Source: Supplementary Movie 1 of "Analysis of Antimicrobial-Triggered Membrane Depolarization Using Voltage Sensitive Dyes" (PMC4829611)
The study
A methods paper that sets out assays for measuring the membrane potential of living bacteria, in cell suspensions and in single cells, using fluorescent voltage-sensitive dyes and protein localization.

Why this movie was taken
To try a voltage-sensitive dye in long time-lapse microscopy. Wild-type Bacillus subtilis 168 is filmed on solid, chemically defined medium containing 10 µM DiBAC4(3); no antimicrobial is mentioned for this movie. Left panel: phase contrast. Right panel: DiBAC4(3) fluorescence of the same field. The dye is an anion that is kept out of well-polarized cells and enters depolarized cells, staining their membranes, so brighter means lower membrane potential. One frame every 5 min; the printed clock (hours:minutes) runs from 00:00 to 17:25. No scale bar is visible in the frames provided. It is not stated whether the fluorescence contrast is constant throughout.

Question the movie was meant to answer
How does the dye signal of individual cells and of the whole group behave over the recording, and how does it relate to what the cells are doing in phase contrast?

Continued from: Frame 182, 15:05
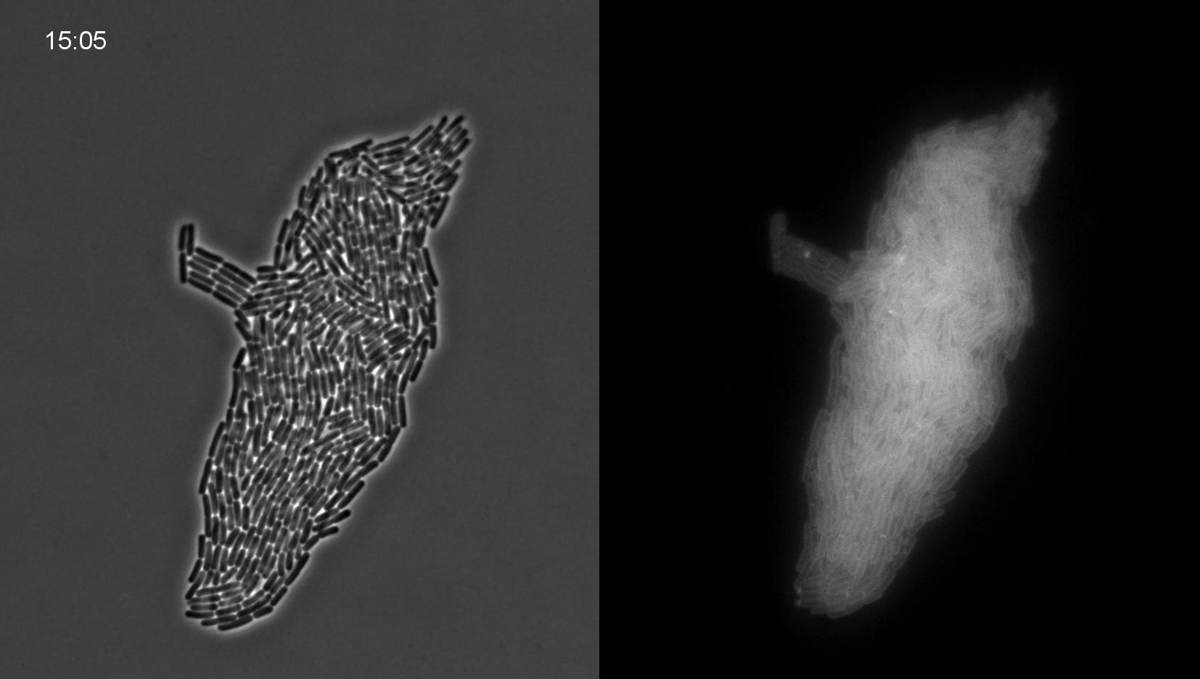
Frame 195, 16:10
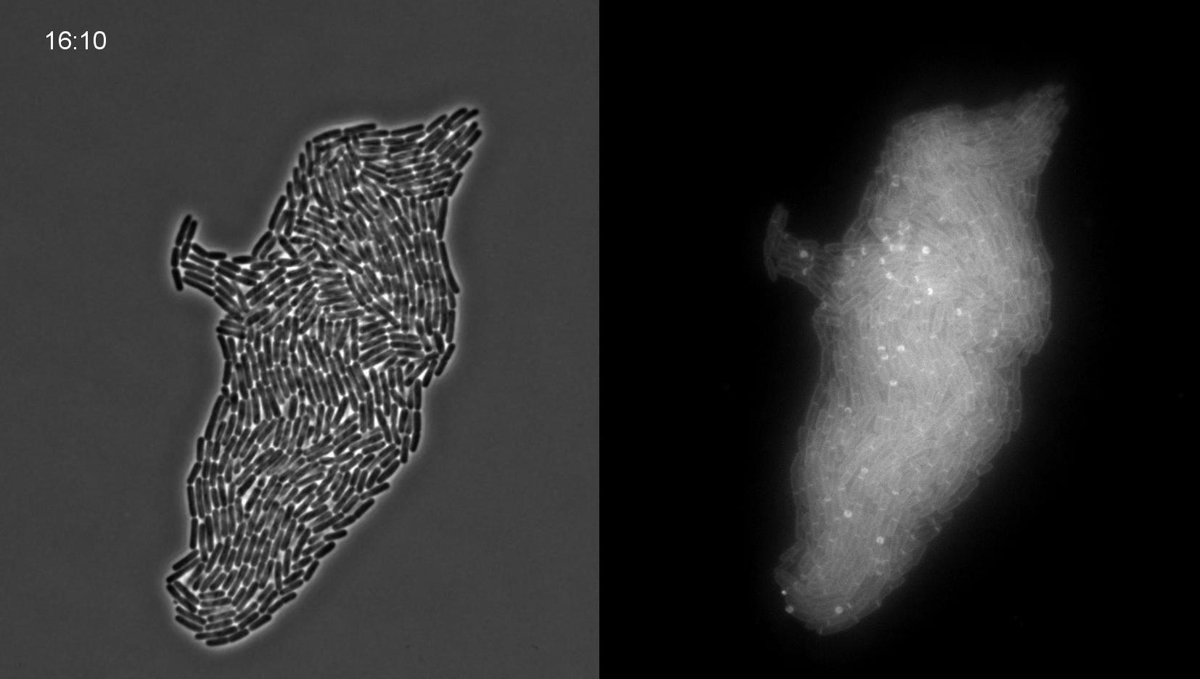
Some cells now appear to be starting to sporulate, even as growth in others picks up again. Colony area rises about 22% in 65 minutes, faster than during the pause, and the outer rods of the arm lengthen by a fifth to a quarter in the 40 minutes after 15:05. Cells that have adapted to poorer nutrients may be growing while others take the alternative route.

From about 15:25, short DiBAC4(3)-rich bars and spots multiply, first near the fork and then along the trunk to the lower tip. By 16:10 several have become cell-width rings, while the rest of those cells is not filled with dye. Starving B. subtilis is known to divide near one pole, after which the mother cell engulfs the small forespore (PMC5158138). That would explain these compact structures through stacked membranes, without whole-cell depolarization, although low forespore potential or local damage could contribute. No phase-bright spores are evident yet.

The arm's persistent bar also becomes ring-like, so it was probably an early polar septum, made close to the start of the growth pause.

Diffuse trunk signal climbs by less than a tenth and the arm does not brighten, so there is still little sign of progressive shared depolarization. Growth widens the trunk, and cells at the arm's tip pivot into a T.

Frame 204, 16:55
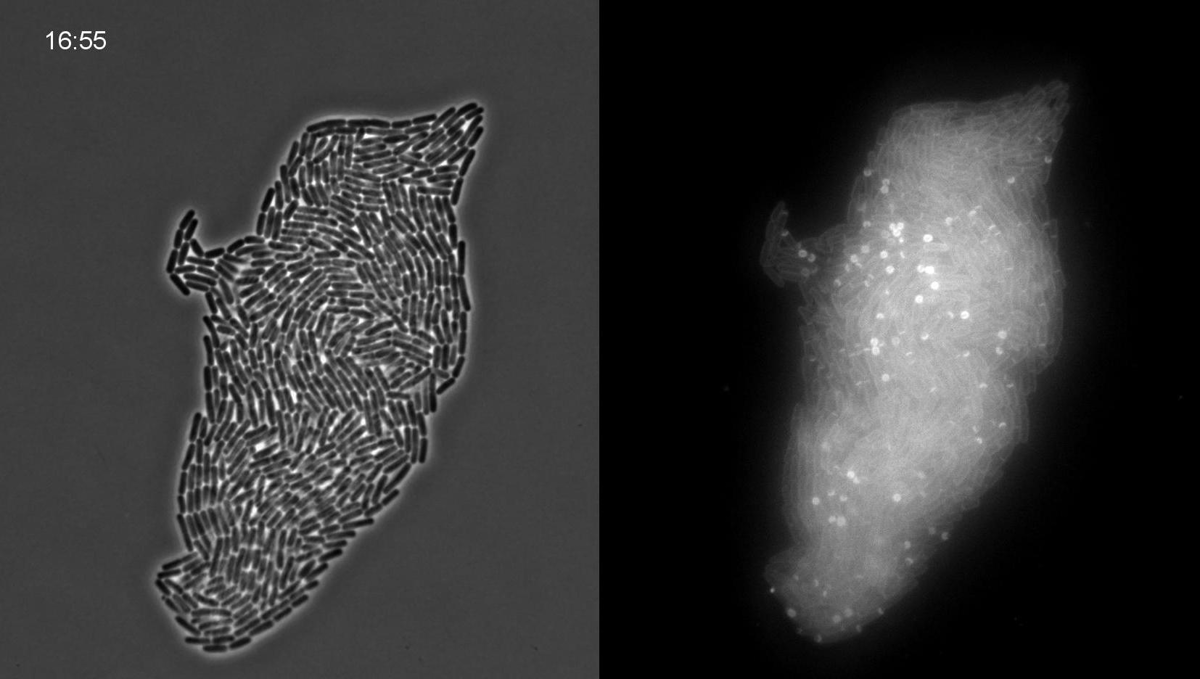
More cells commit to sporulation, and those that began earlier advance. DiBAC4(3)-rich structures nearly double in number, spreading from the fork and lower trunk to the flanks and arm. Near the fork, cups close into brighter, cell-width rings over about 20 to 40 minutes, while the straight bars that precede them last longer. This strengthens the forespore reading: the mother cell's membrane probably curves around the polar septum and engulfs the small compartment. New bars still appear beside finished rings, so entry is staggered, as expected from cell-to-cell variation in Spo0A activation.

The rings' brightening probably reflects stacked membranes, though low forespore potential could add to it. The attached mother cells stay unfilled, so sporulation brings no obvious whole-cell depolarization. Diffuse trunk signal rises by about a tenth while the arm stays dim, as thicker stacking and light spread from the rings would produce. No phase-bright spores are evident, consistent with immature forespores.

Non-sporulating cells probably drive the remaining growth, about 13% in area. The trunk bulges around the arm's base, shortening its exposed part, while interior rods turn into a swirl.

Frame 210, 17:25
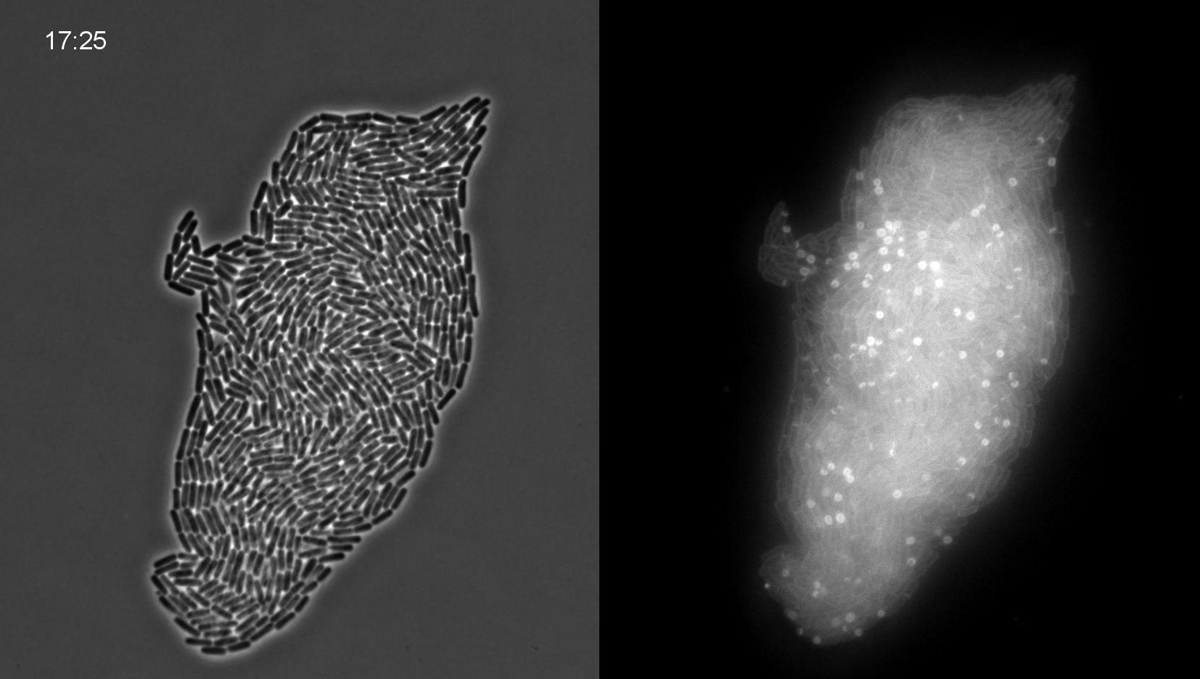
Sporulation continues to spread through the colony, with early and later stages side by side. On the right flank, several DiBAC4(3) bars and cups become closed, cell-width rings within about 20 to 30 minutes, while fresh bars appear beside them and more rings gather around the arm's base. This is probably successive polar division and engulfment. Earlier rings persist without filling their mother cells, as expected for attached forespores rather than dying cells. No phase-bright spores are evident. That fits the timing, because cortex and coat maturation usually takes hours after polar division, and apart from one earlier bar in the arm the first bars appeared only two hours ago.

Area rises only about 7 to 9%, mostly as the flanks bulge, and the notch on the right flank fills in as rods realign. Diffuse trunk signal rises steadily by nearly a tenth, which thickening layers, light from the many bright rings or mild depolarization deep in the trunk could each explain. Over the recording, only the cell that lysed showed clear whole-cell depolarization. The other bright structures follow septa, stacked cells and probable forespores, so membrane architecture, as well as potential, shapes this dye's signal.

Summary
*Bacillus subtilis* pumps protons outward to hold its cytoplasm negative, which powers growth and repels anionic DiBAC4(3). A single rod, probably already partitioned by a septum, lengthens only about 12% in 45 minutes. It then speeds up, reaching a doubling time near 1.4 hours by 06:45. Septa appear as transient DiBAC4(3) bands before sisters separate. Elongation against joined or crowded neighbours folds the family at its junctions, producing a forked colony by 09:00, and from about 08:40 pushes rods over one another into a second layer that spreads through the trunk.

One rod fills with dye from about 10:45, stops growing, pales in phase contrast from about 11:40 and collapses at 12:25–12:30, while its touching relatives stay dim and multiply. Growth of the whole colony, including the one-layer arm, falls abruptly at about 13:15–13:35, then partly recovers from about 15:00. One dye-rich bar appears in the arm near 13:40; from 15:25, bars, cups and then cell-width rings accumulate without filling the attached cells. They probably mark polar septa and engulfed forespores of cells entering sporulation asynchronously. By 17:25 the colony holds several hundred rods, still expanding slowly, with no evident phase-bright spores.

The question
The movie answers it partly. For individual cells, the signal is low during growth and division (02:15–09:00). It fills one non-growing cell before it empties and collapses (10:45–12:30) and marks septa and probable forespores. Only the filled cell clearly fits whole-cell depolarization; the bands and rings follow membrane architecture at least as well.

For the group, trunk signal rises from about 08:40 to 13:25 while growth is fast, stays nearly level through the growth pause, and climbs slowly again after 15:05. The first rise follows cells stacking: the bright areas have rod-shaped edges, coincide with crossing bodies in phase contrast, and fall into intensity steps. The one-layer arm shows no upward trend from 09:15 to 16:55, even when its growth stalls. Group signal therefore mostly reports how many membranes lie in the light path, and mild depolarization inside the trunk cannot be separated from it without optical sectioning, calibration or a depolarized reference.

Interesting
1. Probable forespores become DiBAC4(3)-rich, in a staggered pattern densest near the fork and in the lower trunk. I am fairly confident of sporulation, less so of why they brighten: stacked membranes or low forespore potential. Filming a *spo0A* mutant, a forespore-specific σF reporter and a potential-independent membrane dye would separate these; longer filming should show phase-bright spores.

2. One cell depolarizes nearly an hour before it begins to lose phase density and about an hour and three quarters before it collapses, without visible spread. The order is clear, but it is a single case and the cause unknown. Many colonies imaged with propidium iodide, a prophage reporter and prophage-free or autolysin mutants could distinguish membrane damage, prophage induction and wall failure.

3. Growth pauses suddenly at about 13:30 in the exposed arm and the packed trunk alike, then partly resumes as sporulation spreads. A shared nutrient limit followed by a switch to a poorer nutrient would explain this better than crowding or steadily accumulating light or dye stress; confidence is moderate, because the medium's state is not measured and few arm cells can be followed. Replenishing medium by flow, varying the carbon sources, illumination and dye, and reporters for catabolic genes would test it.

